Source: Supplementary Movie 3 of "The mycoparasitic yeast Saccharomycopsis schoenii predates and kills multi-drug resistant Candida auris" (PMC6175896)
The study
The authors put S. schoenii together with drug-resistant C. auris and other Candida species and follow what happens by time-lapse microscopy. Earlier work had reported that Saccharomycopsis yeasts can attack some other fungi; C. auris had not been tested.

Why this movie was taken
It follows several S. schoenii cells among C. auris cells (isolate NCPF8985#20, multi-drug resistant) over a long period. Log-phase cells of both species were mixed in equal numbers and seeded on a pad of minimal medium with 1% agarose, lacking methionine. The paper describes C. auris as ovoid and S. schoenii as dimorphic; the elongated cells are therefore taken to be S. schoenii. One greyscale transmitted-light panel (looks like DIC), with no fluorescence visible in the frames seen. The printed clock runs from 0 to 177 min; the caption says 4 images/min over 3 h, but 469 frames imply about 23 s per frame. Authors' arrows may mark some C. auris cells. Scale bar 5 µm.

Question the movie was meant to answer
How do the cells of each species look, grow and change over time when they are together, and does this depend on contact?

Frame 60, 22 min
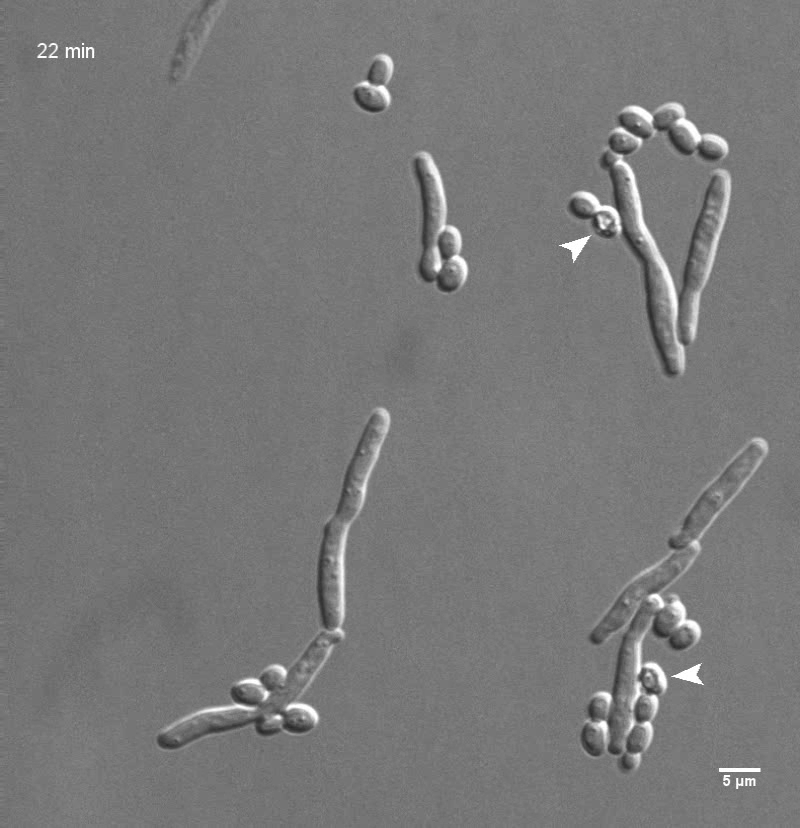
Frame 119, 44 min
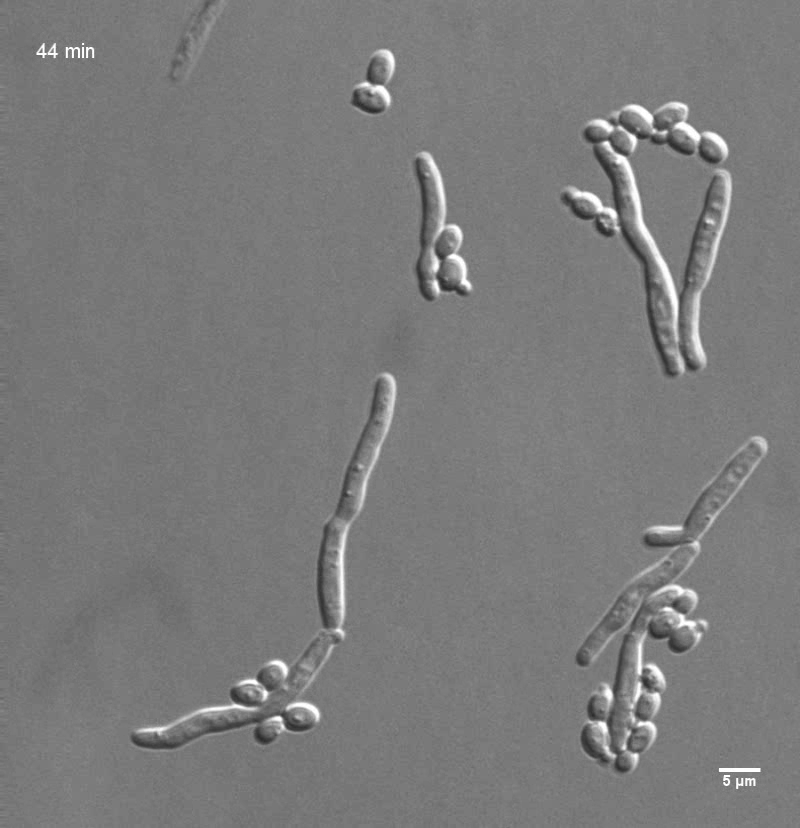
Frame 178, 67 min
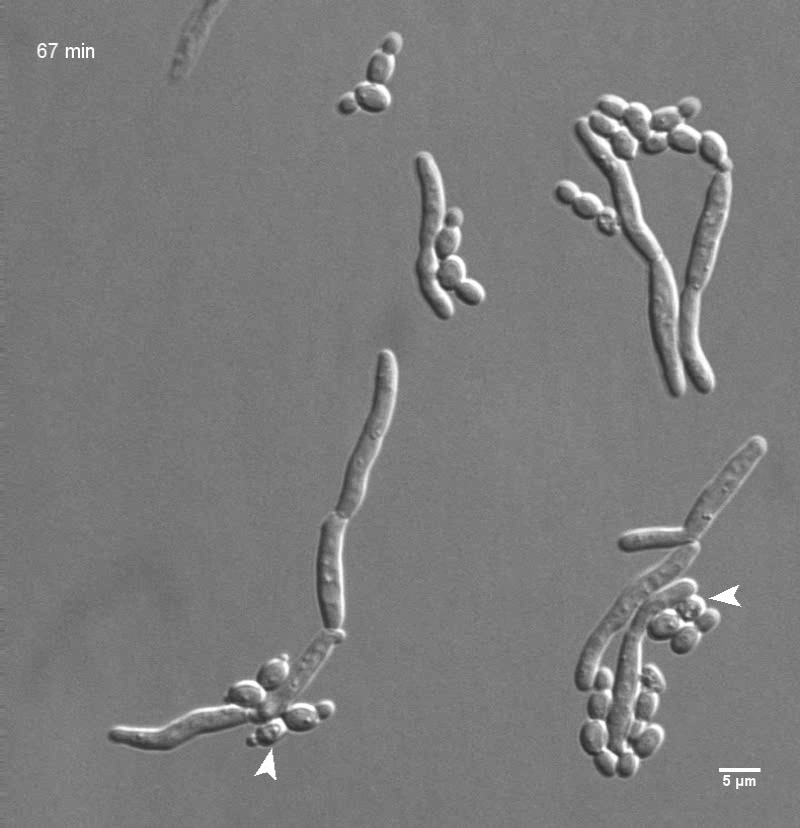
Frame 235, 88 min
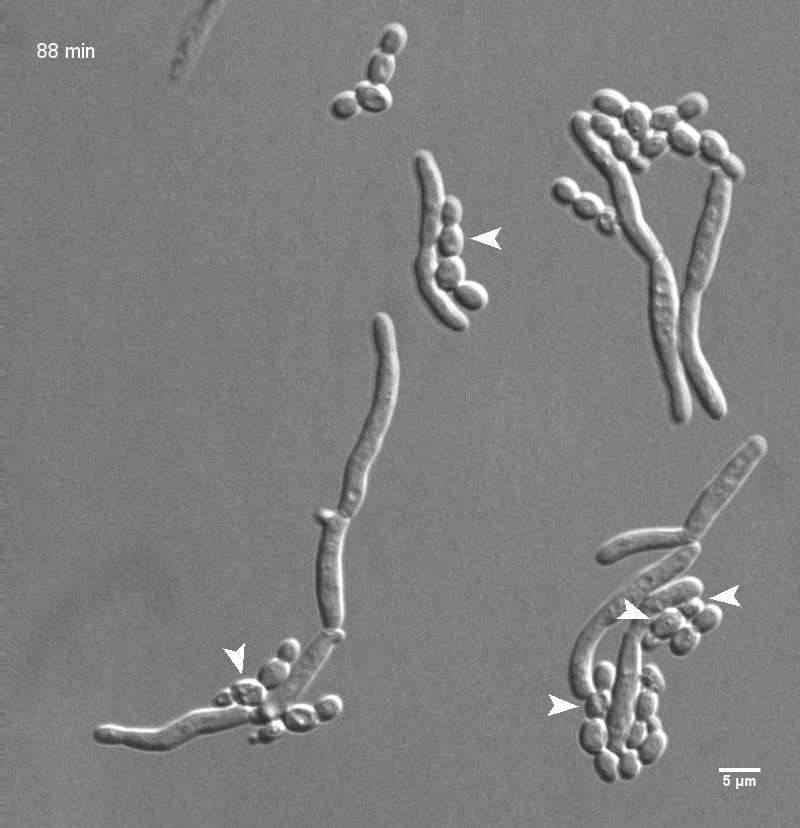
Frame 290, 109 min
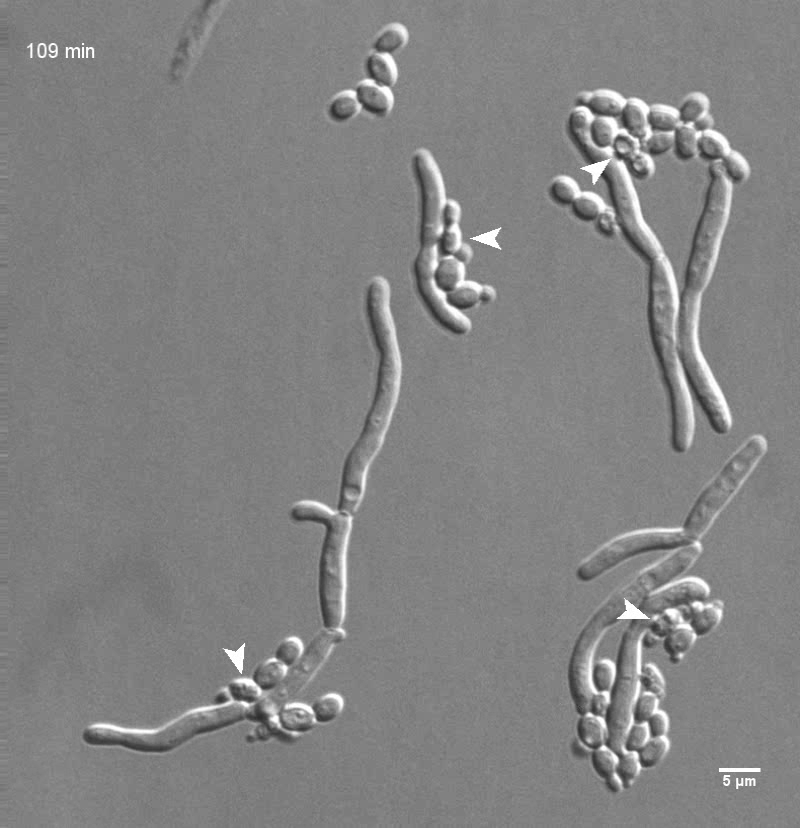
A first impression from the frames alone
Contact-limited killing with a long, variable wait followed by a short, similar collapse. In the frames, touched C. auris cells stay smooth for very different times: about 14 min for the first two victims, over an hour beside the short S. schoenii cell, nearly two hours for one junction cell. Each then gains a swollen rounded inclusion and loses it abruptly about 8-17 min later, turning granular and shrinking. The initially contact-free group grows more than fourfold in area with no clear death. Inference: a slow or probabilistic local step (recognition, adhesion, wall digestion, peg formation) sets the wait, and a fixed physiological failure follows breach. Predation by penetration peg is known for Saccharomycopsis on other yeasts, but no peg is resolved here.

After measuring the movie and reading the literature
Touched prey yeasts wait variably, then collapse fast
In one movie, seven Candida auris cells already touching the predatory yeast S. schoenii took from about 13 to 132 minutes to show distress, while the step from distress to collapse took about 6 to 17 minutes; the death sequence is already published, and what sets the wait is untested.

What the claim needs and lacks comes first. Movie 3 does not show penetration pegs, the moment of first contact, or the predator's cell-cycle stage, and there is no predator-free movie. So why some prey wait so long cannot be tested here. The comparison of variability is also weak: with seven waits, wait and collapse differ in spread in minutes (p=0.033) but not proportionally (p=0.21), and removing one cell loses the first result.

What is seen is simpler. S. schoenii kills other yeasts by piercing them. All 12 arrowed C. auris victims vacuolate and then shrink, by eye. In 9 of 11 traced cells internal texture drops within about a minute by more than any of six surviving cells ever did; one victim fails that test and one changes in the opposite direction. Vacuolation to collapse took 5.7-12.2 min by trace or 8-17 by eye. Seven cells lying against a predator near the start began dying 13-132 min into filming, and some touched cells were alive at the end. The one free group grew about fourfold by frame 380 with no death.

Several results go against the first reader's wording. The round inclusion is not a death mark: one victim made and lost one about 100 frames before dying, and free and spared cells have them. One victim kept its round body. Movie 1's single victim took about 12-19 min, outside the trace range of Movie 3. Small attached buds of five victims stop or collapse with the mother by eye, but only one of three traced buds clears the noise; the clearest to the eye, on V9, touches no predator. Three of three larger relatives outlived the dead cell, though Movie 1's daughter did not. Four onsets in three clusters fall within 8 frames (p=0.014, chosen after looking), so a field-wide influence is not excluded.

The source paper already reports contact, peg, vacuolation within minutes, collapse, and 0.6% death in C. auris alone. The nearest later paper timed peg-to-death at about 25 min, as fast as 16, linked attack to the predator's cell cycle and found connected daughters die. What remains new is a small set of waits in one movie. I lean to predator-side timing (45%) over a prey-side step (30%), as inference only.

Verdict: a real but ordinary sequence, already known, with a useful timing note. Deciding test: film many pairs from first contact with peg and predator cell-cycle markers.

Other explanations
1) Prey-side slow or probabilistic step (recognition, adhesion, wall digestion; the first reader's view), 30%. For: wide waits. Against: nothing directly; 7 waits with unknown start cannot test exponential versus peaked. May act together with the predator-side cause (undecided mixture, 10%).
2) Field-wide trigger, 10%. For: 4 of 12 onsets, in three separate clusters, fall within 8 frames (p=0.014, window chosen after seeing the data; p=0.07 for 15 frames), collapse clustering p=0.05-0.07, and some non-dying cells show transient vacuoles at about frames 215-240. Against: no jump in static-focus measures; untouched cells did not die.
3) Ordinary death or phototoxicity, <3%. For: Methods describe CW/PI staining, so light stress is conceivable. Against: 0.6% death at 6 h for C. auris alone; free group grows.
4) Focus artefact, <3% for the permanent shrinkage; more plausible for faint vacuoles in survivors.
5) Freely diffusing toxin, about 2%. Against: 3 of 3 larger relatives outlived the dead cell they abutted.

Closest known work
Nearest: PMC11392346 (opened by keyword), S. schoenii on S. cerevisiae, n=29: peg to loss of nuclear GFP about 25 min, as fast as 16; attack coordinated with predator cell cycle; connected daughters die, even after mitosis. Same short killing phase and shared mother-daughter death. Different prey, and timing starts at the peg. Left as new: only the contact-to-vacuolation waits (7 cells) in C. auris and the aborted inclusion (1 cell).
PMC6508603 (opened by keyword): contact, vacuolation, shrinkage; untouched S. cerevisiae keep budding. Same sequence; no per-cell wait in passages read.
PMC6175896 (source, opened): same sequence in C. auris.
PMC13608737 (review, opened; keyword search gave no match).
PMC12857228 (not opened; abstract): prey adhesion and wall features affect predation efficiency.

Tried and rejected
Wait proportionally more variable than collapse: not established (CV ratio interval includes 1; log-scale p=0.21). Inclusion as a death marker: rejected (V10, free and spared cells). Abrupt inclusion loss in every victim: rejected (V11; V3 below noise). Bud death as a measured result: only 1 of 3 traced buds exceeds noise; the rest is by eye. Cluster-wide synchrony: onset p=0.014 post hoc, others 0.05-0.07; left open. First area measurement cut off the group's top and gave 3.4x at frame 380; replaced. Exponential versus peaked wait: not testable with 7 left-truncated cells. Supplementary figure images: could not be opened.

